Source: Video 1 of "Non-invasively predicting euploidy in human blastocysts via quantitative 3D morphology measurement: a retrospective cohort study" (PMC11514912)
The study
The authors image unhatched Day 6 human IVF blastocysts (136–142 h after insemination) from many sides, build a 3D surface model, measure diameter, outer trophectoderm (TE) cells and inner cell mass (ICM), and test whether these measurements predict chromosome status from genetic testing of biopsied TE cells.

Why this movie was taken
To show how multi-view images are obtained while preparing for TE biopsy. A holding micropipette (apparently the wide one at left) holds the blastocyst; a biopsy micropipette (apparently the narrow one at right) is used to push and turn it by small angles. Images are taken at the middle plane and at a lower plane chosen to show individual TE cells and the ICM. Single-panel light microscopy with no marker described; colours report no label. The ploidy of this blastocyst, frame interval and scale are not given.

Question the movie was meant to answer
How is a blastocyst handled and turned under the microscope, and what can be seen of it in different orientations and focal planes?

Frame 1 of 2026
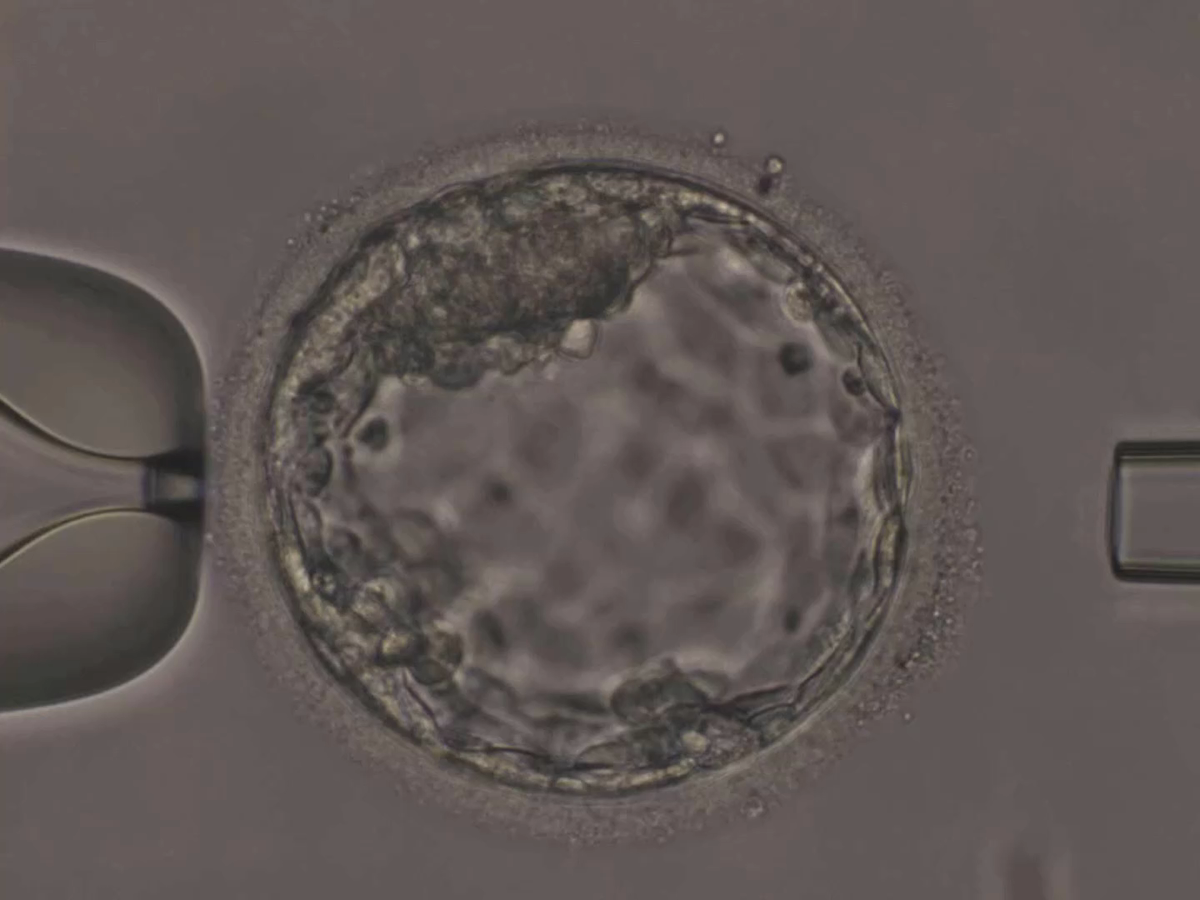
This human Day 6 blastocyst is a fluid-filled epithelial shell, and it is fully expanded but still enclosed in its zona pellucida. The trophectoderm (TE) forms the wall and would give rise to placenta. In mouse embryos, Na/K-ATPase in this epithelium drives water inward and junctions between its cells seal the fluid in (PMC3617173); the same process probably inflates this cavity and stretches both epithelium and zona. The inner cell mass (ICM), source of the fetus and yolk sac, sits against one side of the wall.

Here the cavity fills most of the embryo and the TE is pressed into a thin rim, which implies that its seal is working. The ICM is a compact, flattened mass whose individual cells are hard to resolve, as expected of tightly adherent cells. A faint polygonal mosaic across the cavity is probably TE of the wall above or below the focal plane. Thicker cell clusters bulge inward opposite the ICM, and small dark round bodies near the wall may be fragments or dying cells; without a label I cannot tell.

The holding pipette lies against the zona and the biopsy pipette is still clear of it. Turning the embryo will test how the ICM and TE look from other sides; ploidy cannot be read from this view.

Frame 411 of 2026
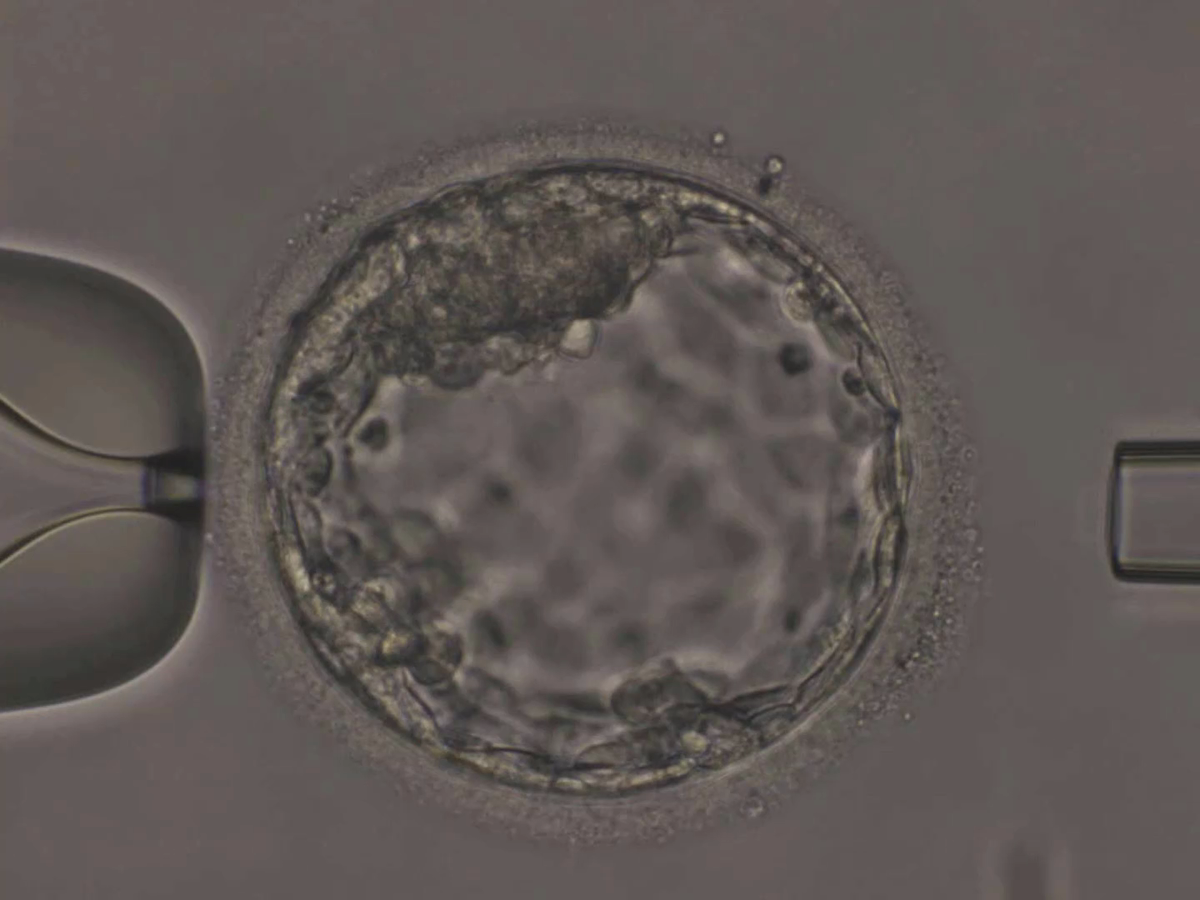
The blastocyst cannot yet be judged stable, because this stretch is almost entirely one still picture of it: the same image is repeated from the start to about frame 401, and live footage begins only just before frame 411. The unchanged diameter, thin TE rim and seating of the ICM therefore say nothing about whether the epithelium holds its fluid, pumps, or leaks while held.

The same limit applies to the small dark round bodies near the wall and to the cell clusters opposite the ICM. Bodies floating in the cavity and bodies attached to TE cells would look equally motionless in a repeated image, so their attachment stays open. Nor can the absence of dividing or moving cells be counted as a finding.

What this view does give is a middle-plane reference: an expanded cavity, a thin TE wall and a compact ICM, with the biopsy pipette still clear of the zona. The first live frames match it closely, so the embryo has not collapsed.

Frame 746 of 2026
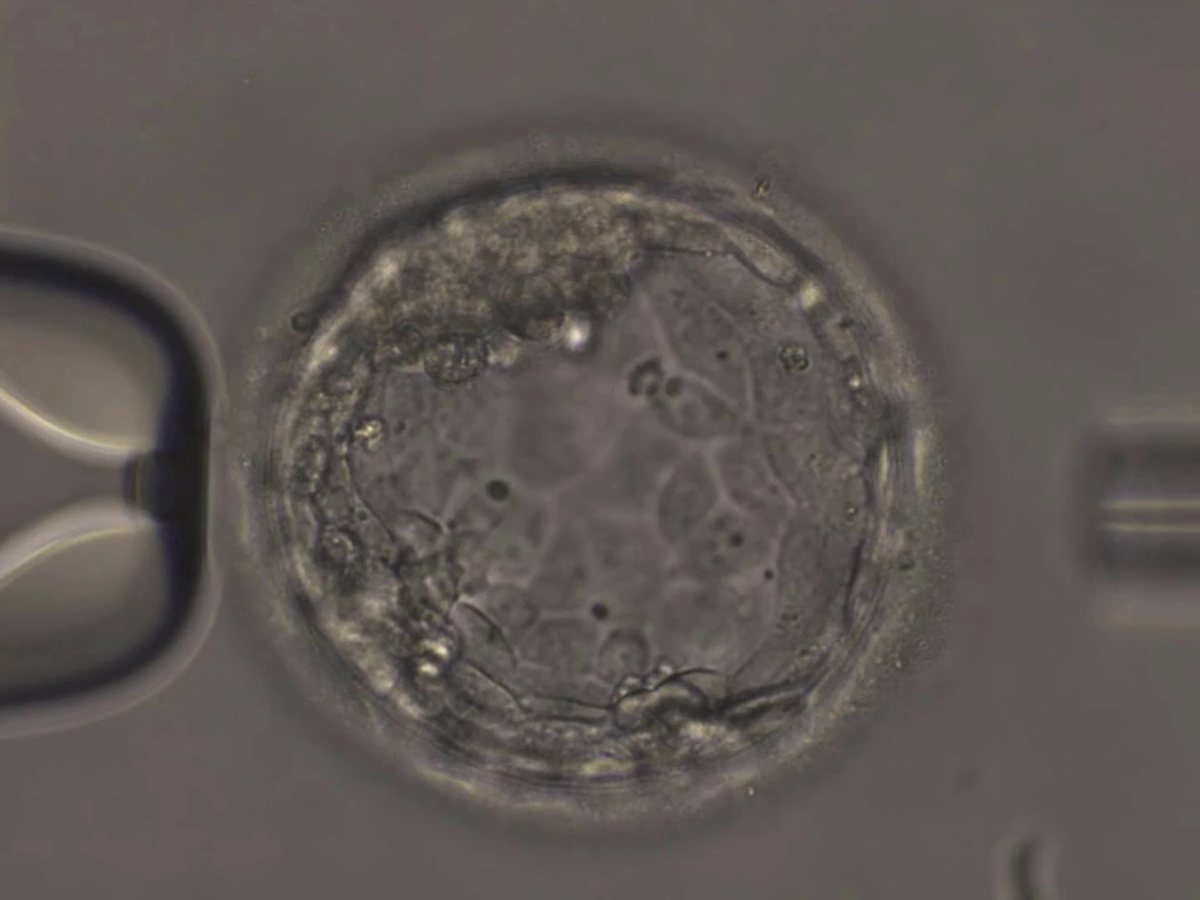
The trophectoderm (TE) of the cavity wall now shows itself as a continuous sheet of broad, flat polygonal cells, their borders mostly meeting three at a time. The embryo has not changed; between about frames 450 and 500 the focus steps away from the middle plane, probably to the lower wall. This supports the earlier reading of the faint mosaic as TE. Wide cells without visible gaps fit an epithelium stretched by cavity pressure, though tight junctions cannot be seen directly.

The TE rim looks thicker because the curved wall is now viewed obliquely, so it is not evidence of cell swelling or cavity collapse. Several dark bodies sharpen into granular or vesicle-like clusters, one beside an oval TE cell, which places them near the focused wall; smaller dark dots over the sheet could be lipid droplets or fragments.

The ICM keeps its position, and rounded cells and one small bright body are resolved along its cavity edge. After refocusing, the movie again repeats one image until about frame 737, so the cells' stillness is not evidence that they are quiescent. The biopsy pipette has not touched or turned the embryo.

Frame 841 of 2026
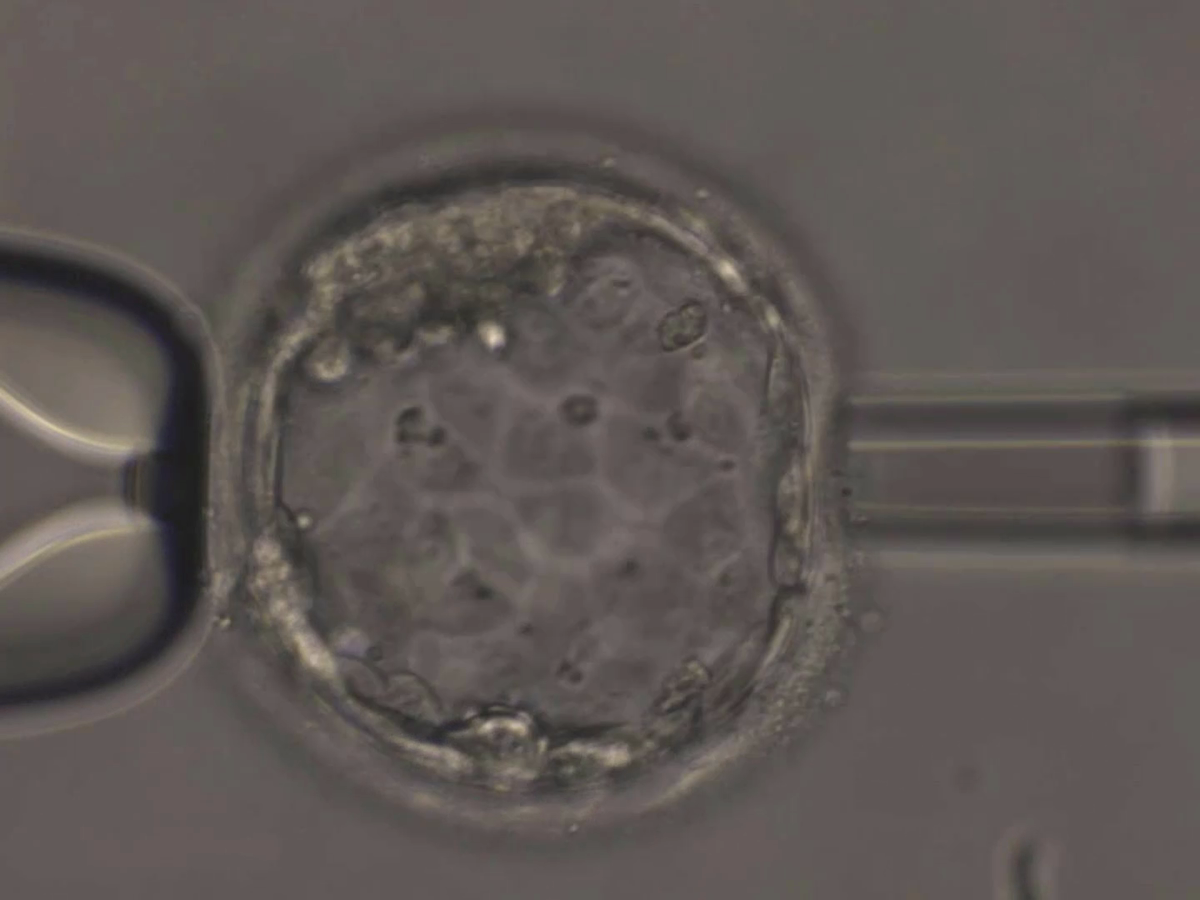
The blastocyst is rolled stepwise by the biopsy pipette, beginning near frame 760, and it turns largely as one body. Two pushes each carry the TE mosaic of the focused wall toward the holding pipette by a little over 20° of roll, while the ICM keeps nearly the same place, as expected if it lies near the axis of rotation. The dark vesicle-like cluster and a ring-like body move with their neighbouring TE cells, and a granular body from the far rim rolls into view. This is the first real evidence that they are attached to the wall, probably as fragments or dying cells.

In each push the pipette meets the zona out of focus and becomes sharp as the embryo turns. It therefore seems to press at one depth and then sweep toward the focused wall, dragging the zona round by friction against the holding pipette.

A third contact now flattens zona and TE at both sides. The embryo was round after the earlier pushes, so this is passive deformation, not contraction. The cavity stays open and the polygonal sheet shows no tear, so its seal probably holds. The thick cells beside the holding pipette give way to a thinner rim, so TE thickness seems to depend on orientation, although focus may contribute.

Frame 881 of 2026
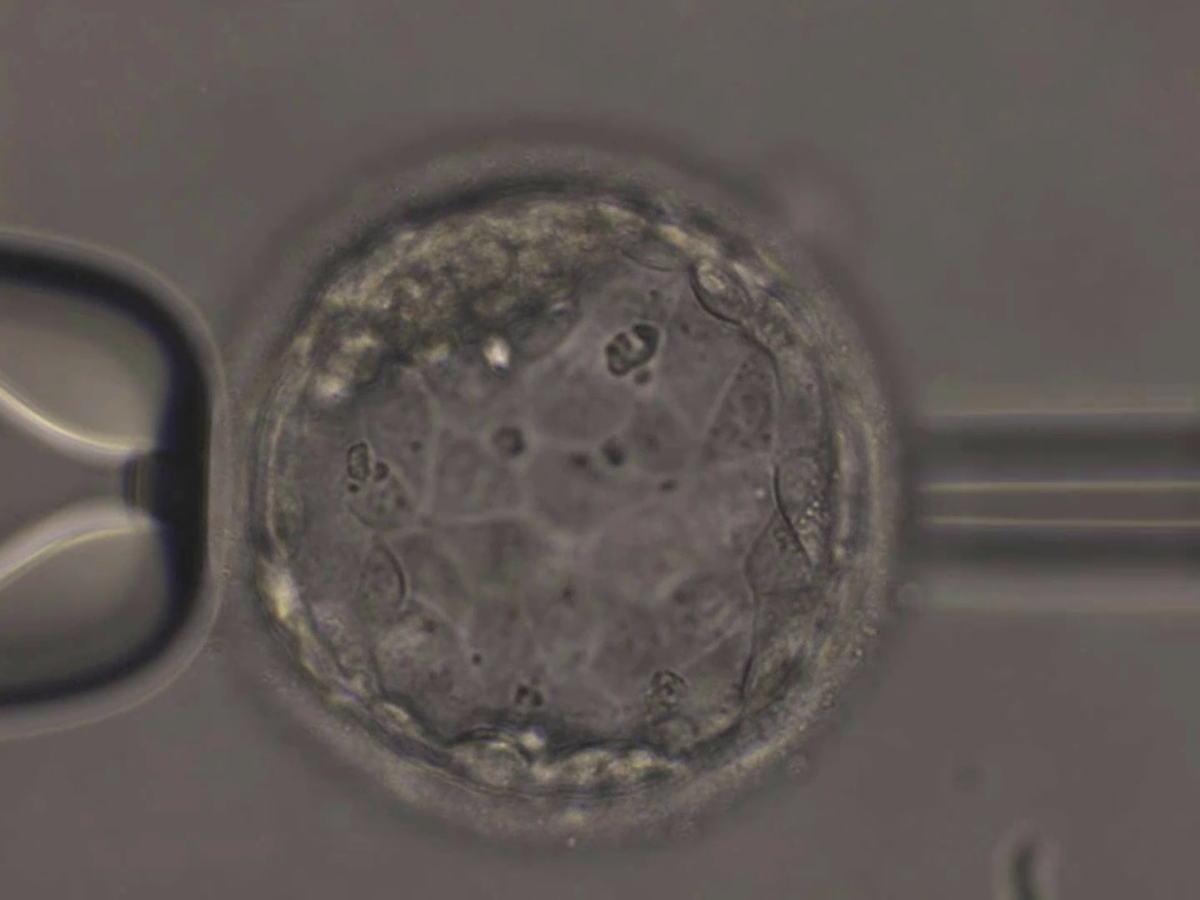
The blastocyst is turned by about 27° within one push and is round again by the time the biopsy pipette leaves, after which it holds that shape. The squeeze had narrowed it by only several per cent and was elastic: the zona and the fluid-filled cavity probably store the deformation and push the wall back out. If playback is near real time, this is too fast for pumping to have refilled a leaking cavity. The cavity stays fully open and the trophectoderm (TE) mosaic remains continuous, which strengthens the case that the seal survived.

The turn happens while the pipette is still pressed on the zona and moving through depth, so recoil restores shape but not orientation. The TE mosaic and its dark vesicle-like bodies end up nearer the holding pipette with roughly the same spacing, so they still behave as attached to the wall. On the biopsy side, TE cells with curved borders bulge into view, one carrying small bright granules, perhaps lipid droplets; orientation and focus can explain their appearance without growth. The ICM barely shifts, again fitting a place near the axis.

The biopsy pipette has returned at a different depth, ready for another push, but the zona shows no new dent.

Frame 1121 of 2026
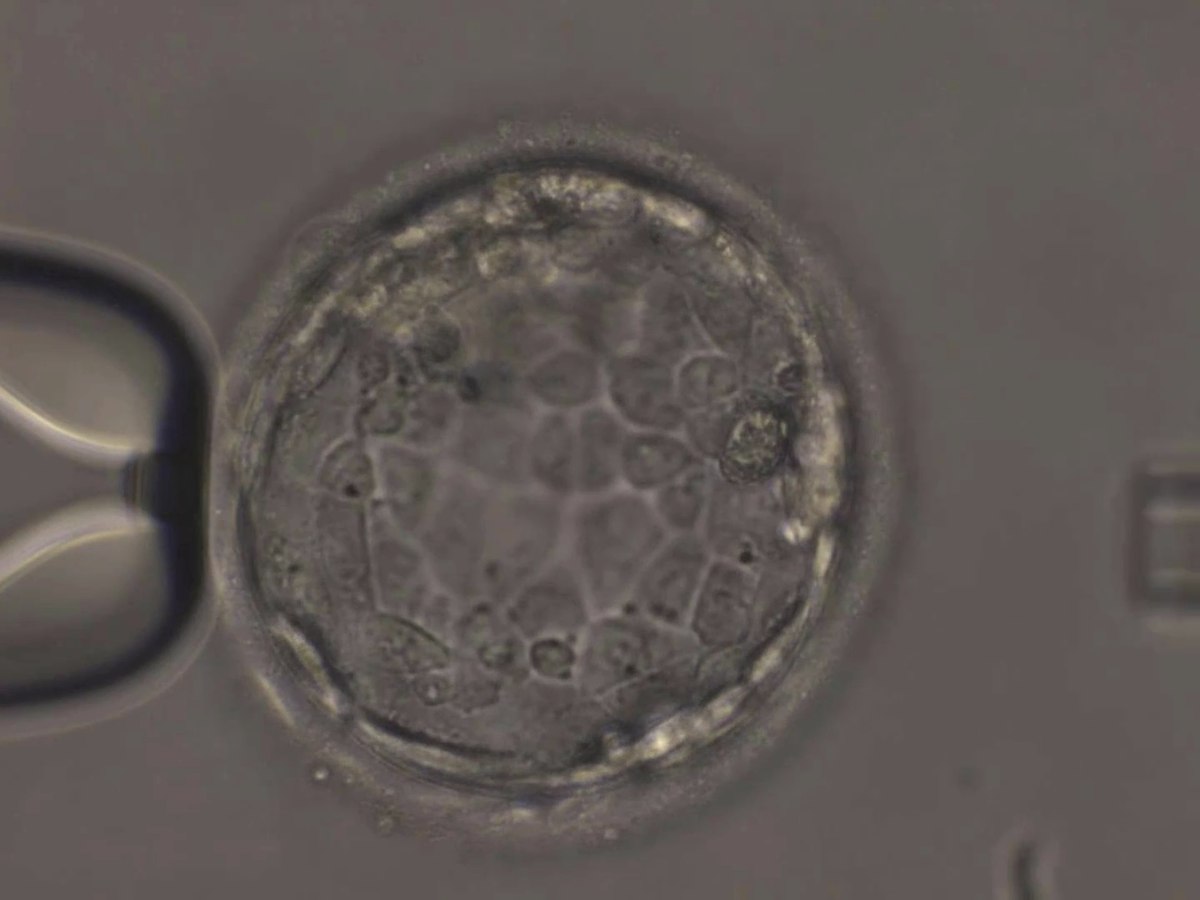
The blastocyst is rolled by seven more pushes of about 20° each, and the newly exposed trophectoderm (TE) shows that this epithelium is not uniform. Small, domed polygonal cells, some less than half the apparent area of their neighbours, are wedged among broad flat ones. Differences in division or stretch from cell to cell could produce this mixture. Curved cells bulging from the biopsy-side rim turn into polygons as they roll into face-on view, so the bulges were at least partly side views of ordinary TE cells, not growth.

A granular cluster and a small round body travel with the mosaic toward the holding pipette, again as if attached. A coarse granular body about as large as a neighbouring cell emerges near the biopsy-side rim; it may be a dying or excluded cell.

The ICM now appears as a thinner, hazier band along the wall. It has probably turned toward the far wall and out of focus rather than shrunk, because the TE under it has rolled through more than a third of a turn.

The wall flattens under pushing and rounds up again on release, with the cavity open and no tear visible.

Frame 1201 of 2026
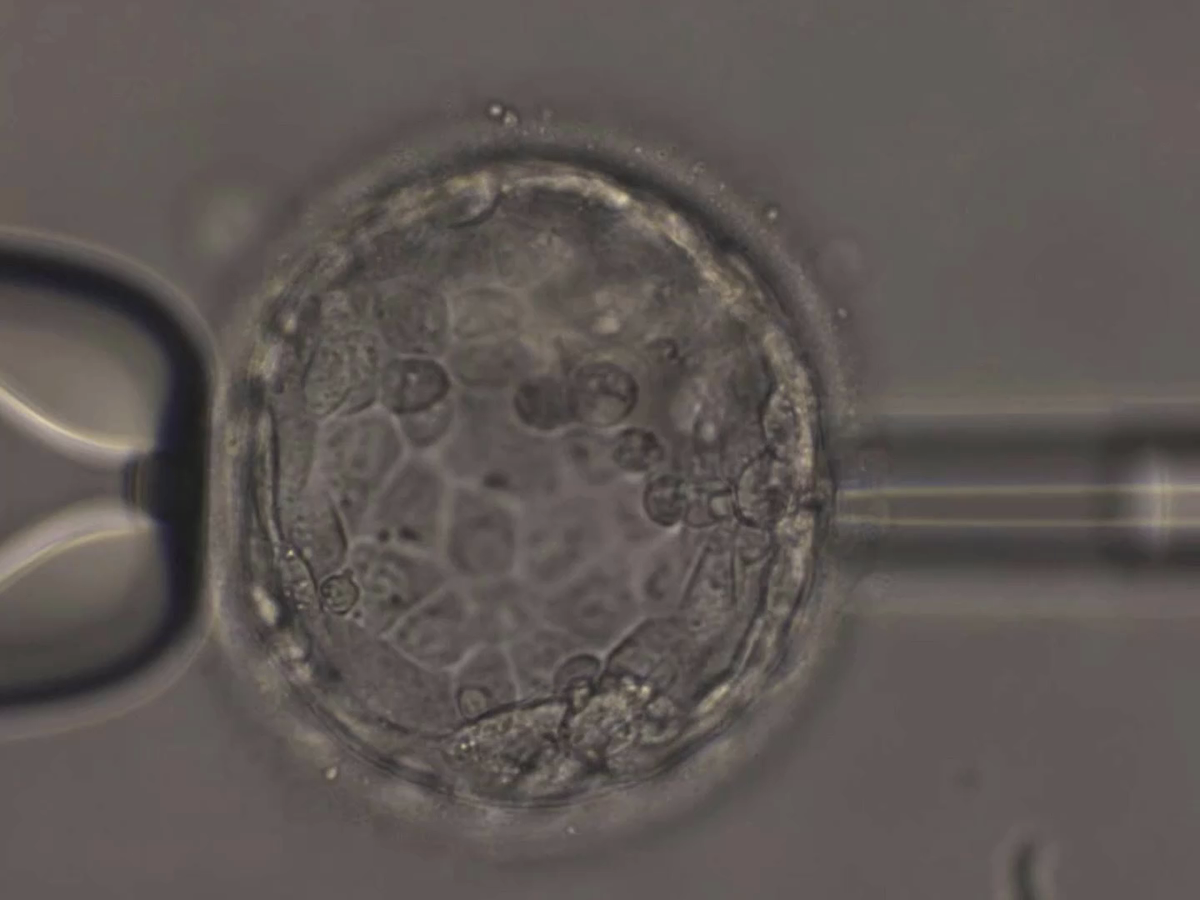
The blastocyst is rolled in two further steps of about 26° each, bringing a region of rounded, poorly integrated bodies into view against the trophectoderm (TE). The coarse granular body I noted near the biopsy-side rim now probably appears as part of a chain: a vacuolated round body with a smaller dark partner, then further round bodies trailing toward the rim. They keep their order as they move toward the cavity centre with the polygonal TE. This fits attachment to the wall, but they keep round outlines instead of sharing the mosaic's straight borders. They are probably excluded or dying cells and fragments. In other human blastocysts, excluded cells can sit loosely on the outer surface (PMC5575028); whether these lie inside the cavity or under the zona is unclear.

A larger granular, lobed mass rolls in at the rim roughly opposite the ICM, perhaps part of the thick clusters seen at the start. The ICM's band gives way to a hazy patch that drifts toward the biopsy side, against the direction of the focused TE. That is what a structure on the far wall of a rolling sphere does, so it is probably the ICM out of focus.

The embryo rounds up between pushes, then flattens again under the present contact, with its cavity still open. Nothing here reveals ploidy.

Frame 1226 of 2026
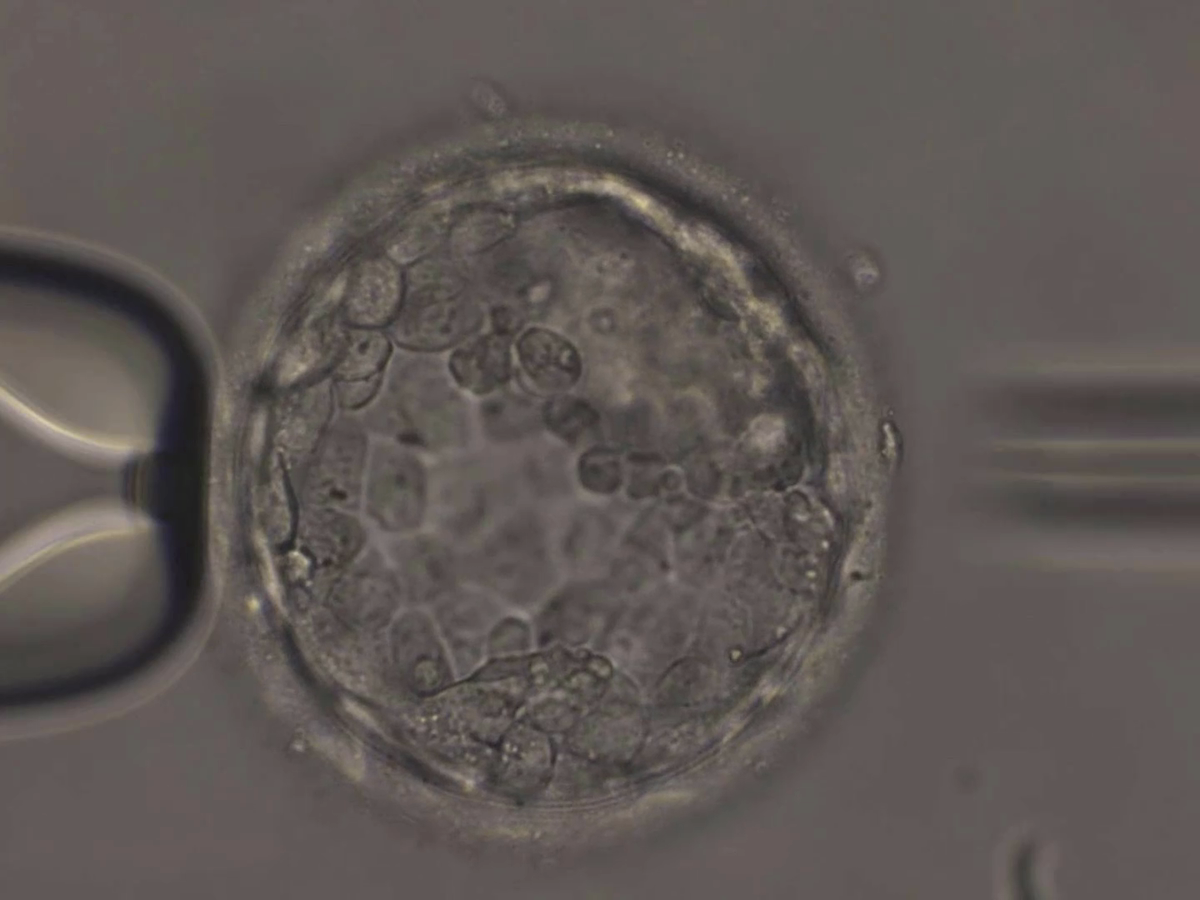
The blastocyst takes one more push and roll of about 20°, flattening between the pipettes and then rounding up by the time the biopsy pipette is clear. The cavity is still open and the trophectoderm (TE) mosaic shows no tear, again fitting elastic recoil of a sealed shell.

The chain of round bodies shifts toward the holding pipette in the same order, together with the focused TE. The hazy mass behind it, probably the ICM, shifts the other way, toward the biopsy side. In a rolling sphere this puts them on opposite walls: the chain lies with the near TE, and the haze on the far side of the cavity. They only overlap in projection, so the chain is unlikely to be rounded cells at the ICM margin, and the excluded or dying cell reading stands.

The lobed mass opposite resolves partly into rounded, cell-sized units, making a thick TE cluster likelier than pure debris. Toward the holding pipette, TE cells bulge as they approach the rim.

Two small marks remain on the zona, spaced about like the pipette's rim. They may be contact imprints or adhering debris; the TE beneath shows no breach.

